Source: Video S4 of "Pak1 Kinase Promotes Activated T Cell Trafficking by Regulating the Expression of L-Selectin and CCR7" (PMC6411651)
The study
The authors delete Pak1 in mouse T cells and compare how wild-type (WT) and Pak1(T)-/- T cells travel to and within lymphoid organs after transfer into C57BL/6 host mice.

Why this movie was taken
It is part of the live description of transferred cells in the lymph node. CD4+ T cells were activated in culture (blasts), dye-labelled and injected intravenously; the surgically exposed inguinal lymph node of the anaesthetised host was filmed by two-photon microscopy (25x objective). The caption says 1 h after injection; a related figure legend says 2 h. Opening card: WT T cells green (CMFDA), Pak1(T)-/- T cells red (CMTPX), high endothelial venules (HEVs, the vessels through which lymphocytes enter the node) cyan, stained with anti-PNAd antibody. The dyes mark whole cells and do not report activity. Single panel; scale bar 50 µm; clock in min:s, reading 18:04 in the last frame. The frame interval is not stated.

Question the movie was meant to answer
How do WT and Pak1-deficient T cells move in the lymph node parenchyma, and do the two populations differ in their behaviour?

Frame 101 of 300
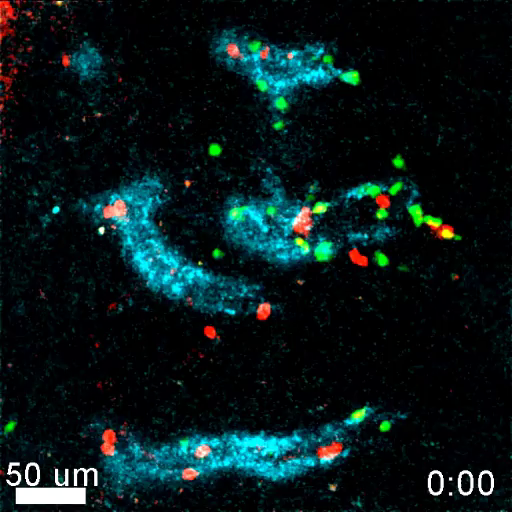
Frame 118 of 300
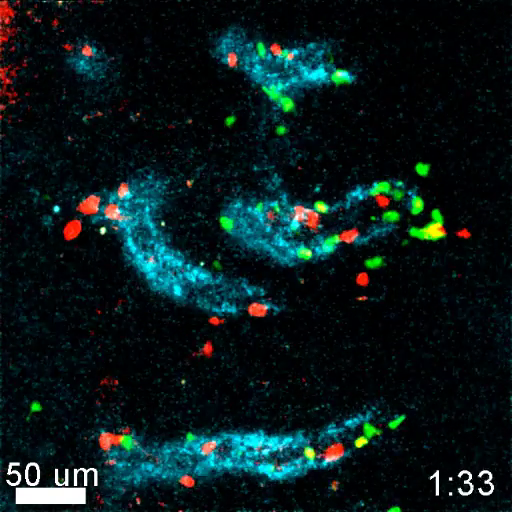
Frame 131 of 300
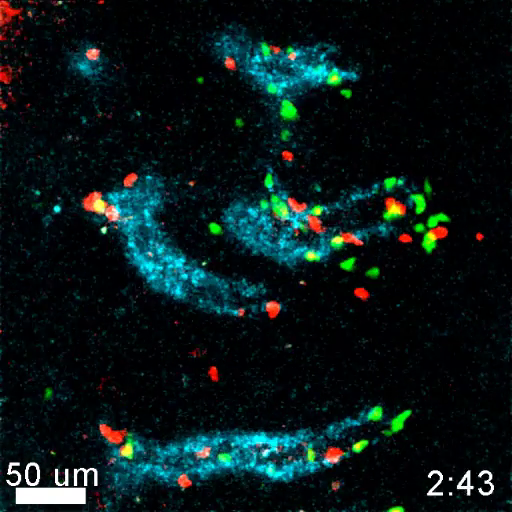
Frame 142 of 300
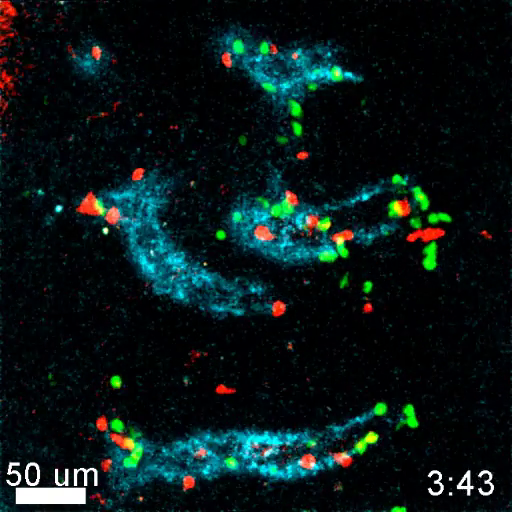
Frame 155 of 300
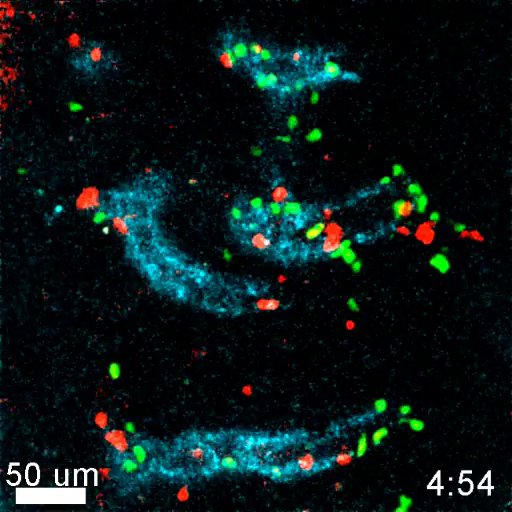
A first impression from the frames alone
WT blasts accumulate while Pak1-deficient blasts hold steady, although both keep arriving. Seen: WT cells in view rise from about 27 to about 50 before late dimming, while Pak1-deficient cells stay near 18-25. New Pak1-deficient cells still appear abruptly in HEVs throughout (for example 8:05-8:43, 16:09, 17:20), so delivery has not stopped. Inference: arrivals without net gain suggest a matching loss, through failed conversion of arrest into entry, return to blood, or departure from the imaged depth. Speed is similar in the two genotypes, so the defect, if real, would lie in retention or wall crossing rather than crawling. Unequal input, depth drift and hidden overlapping cells remain alternatives.

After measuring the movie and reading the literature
Fewer Pak1-deficient T cells land in lymph-node vessels
In this one lymph-node film normal T cells about double while Pak1-deficient T cells end with no gain, and the clearest difference is that fewer than half as many deficient cells are seen landing in the entry vessels; failed crossing or return to the blood was not demonstrated.

Untested first: I cannot check the WT:KO ratio in this mouse's blood, swap the dyes, see depth, or repeat this in another node. All counts come from one field.

Activated T cells enter a lymph node by being caught from the blood in high endothelial venules (HEVs), crossing the wall and crawling away. The first reader saw wild-type (WT) cells accumulate while Pak1-deficient (KO) cells held level although they kept arriving, and inferred a loss after arrival.

The imbalance is real. WT goes from 31 to 62 cells, then 49 as the image dims; KO goes from 32 to 43, then down to 25. HEV brightness falls unevenly to 23-41%, so the last minutes are unsafe for both colours.

The inference is not supported. KO cells outside the vessels do increase, from 10 to 17.5 while WT goes from 14 to 24. The flat total hides a vessel pool that stops growing. Arrivals are unequal: 19 KO against 54 WT landings at the middle setting, and 2.0 to 2.9 times more WT at all 18 settings. Looking at the crops unblinded, about 13 KO and 30 WT are clear arrivals (p=0.014). An earlier, stricter filter found only 8 and 12. Run backwards, the same test finds 11 KO and 13 WT abrupt vanishings, which per cell present is the same rate (p=0.84).

Some results go the other way. Relative to landings, vanishings are commoner for KO (11:19 against 13:54, p=0.08; p=0.03 up to frame 230). Seven of 17 KO landings against 4 of 32 WT are lost within three minutes (p=0.033), though crops show several of these to be broken tracks or cells fading in place. A modest post-landing loss therefore remains possible.

The best reading is reduced capture of KO blasts in this field. Fewer landings is seen; capture rather than supply is inferred, and low L-selectin and CCR7 as the cause is the paper's finding (Fig. 2A), not the movie's. The paper already reports fewer KO cells in nodes with unchanged crossing time (Figs 1B, F, G, 2E), and Fig. 1E appears to be this field. Its WT share is nearly constant over 15-60 min, so the drift here may be local. Video 1 points the same way with few cells, Video 3 shows KO cells landing and one reaching the edge, and Video 5 shows no WT rise.

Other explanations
1) First reader: KO cells land but fail to cross, return to blood or are not retained (about 15% as a substantial contribution). FOR: the gain-per-landing and vanishing-to-landing ratios above; 7 of 17 KO v 4 of 32 WT landings lost over the vessel within 3 min (p=0.033). AGAINST: per cell present the vanishing rate is equal; crops show several early losses to be broken tracks (births 118, 141, 144), a green cell bleeding into red (216), a fragment (263), or cells that shrink and fade in place (107, 202, 235), with no clear detachment among them. Among 11 KO vanishings one is an immobile bead and most are small, dimming objects; a few (196, 131) go within about two frames and could be detachment. Small numbers leave room for a modest loss.
2) Lower KO supply (about 15% as main cause): cells mixed equally, pooled blood recovery similar (Fig. 1B), but not known here. It cannot be separated from poor capture by landing counts alone.
3) Depth drift and dimming: uneven vessel fading is real; makes counts after about frame 250 unreliable and probably adds to the late KO fall. Does not readily explain the landing gap before frame 230.
4) Overlap and threshold effects: green objects crossing threshold inflate WT landings (24 or so of 54 not clear), red clumps hide KO; the eye-cleared ratio stays near 2.3.

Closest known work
Nearest, opened: PMC6411651 (the source): same cells and apparently same field, KO deficit attributed to low homing receptors with normal crossing; left over here is only the count of visible landings and the split by compartment in one clip. PMC9715433 (opened in part): normal T cells cross HEV endothelium in 1.5 min and stay about 21 min in the perivascular channel, so cells over the vessel outline need not be luminal and an 18 min clip misses many entries; no Pak1. PMC8024898 (opened in part): ARHGAP45 loss lowers node entry, attributed to impaired crossing rather than capture. PMC7417590 (abstract only): Cosmc-null B cells arrest normally but fail to home. PMC4686857 (abstract only): Rap1 loss impairs homing of naive T cells to nodes.

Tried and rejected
LoG peak counts: red specks and HEV speckle inflate KO early. Automatic in-to-out crossings (22 WT, 15 KO) and in-vessel losses (56 WT, 53 KO ending over vessel) not used as rates: projection and broken tracks dominate. First landing filter (12 WT, 8 KO) too strict in crowded vessels, and it gives no significant difference. Early-loss difference (p=0.033) weakened by crops. Counts after frame 250 not relied on. My first report said Video 1-type support only and did not run the backwards test; now run.

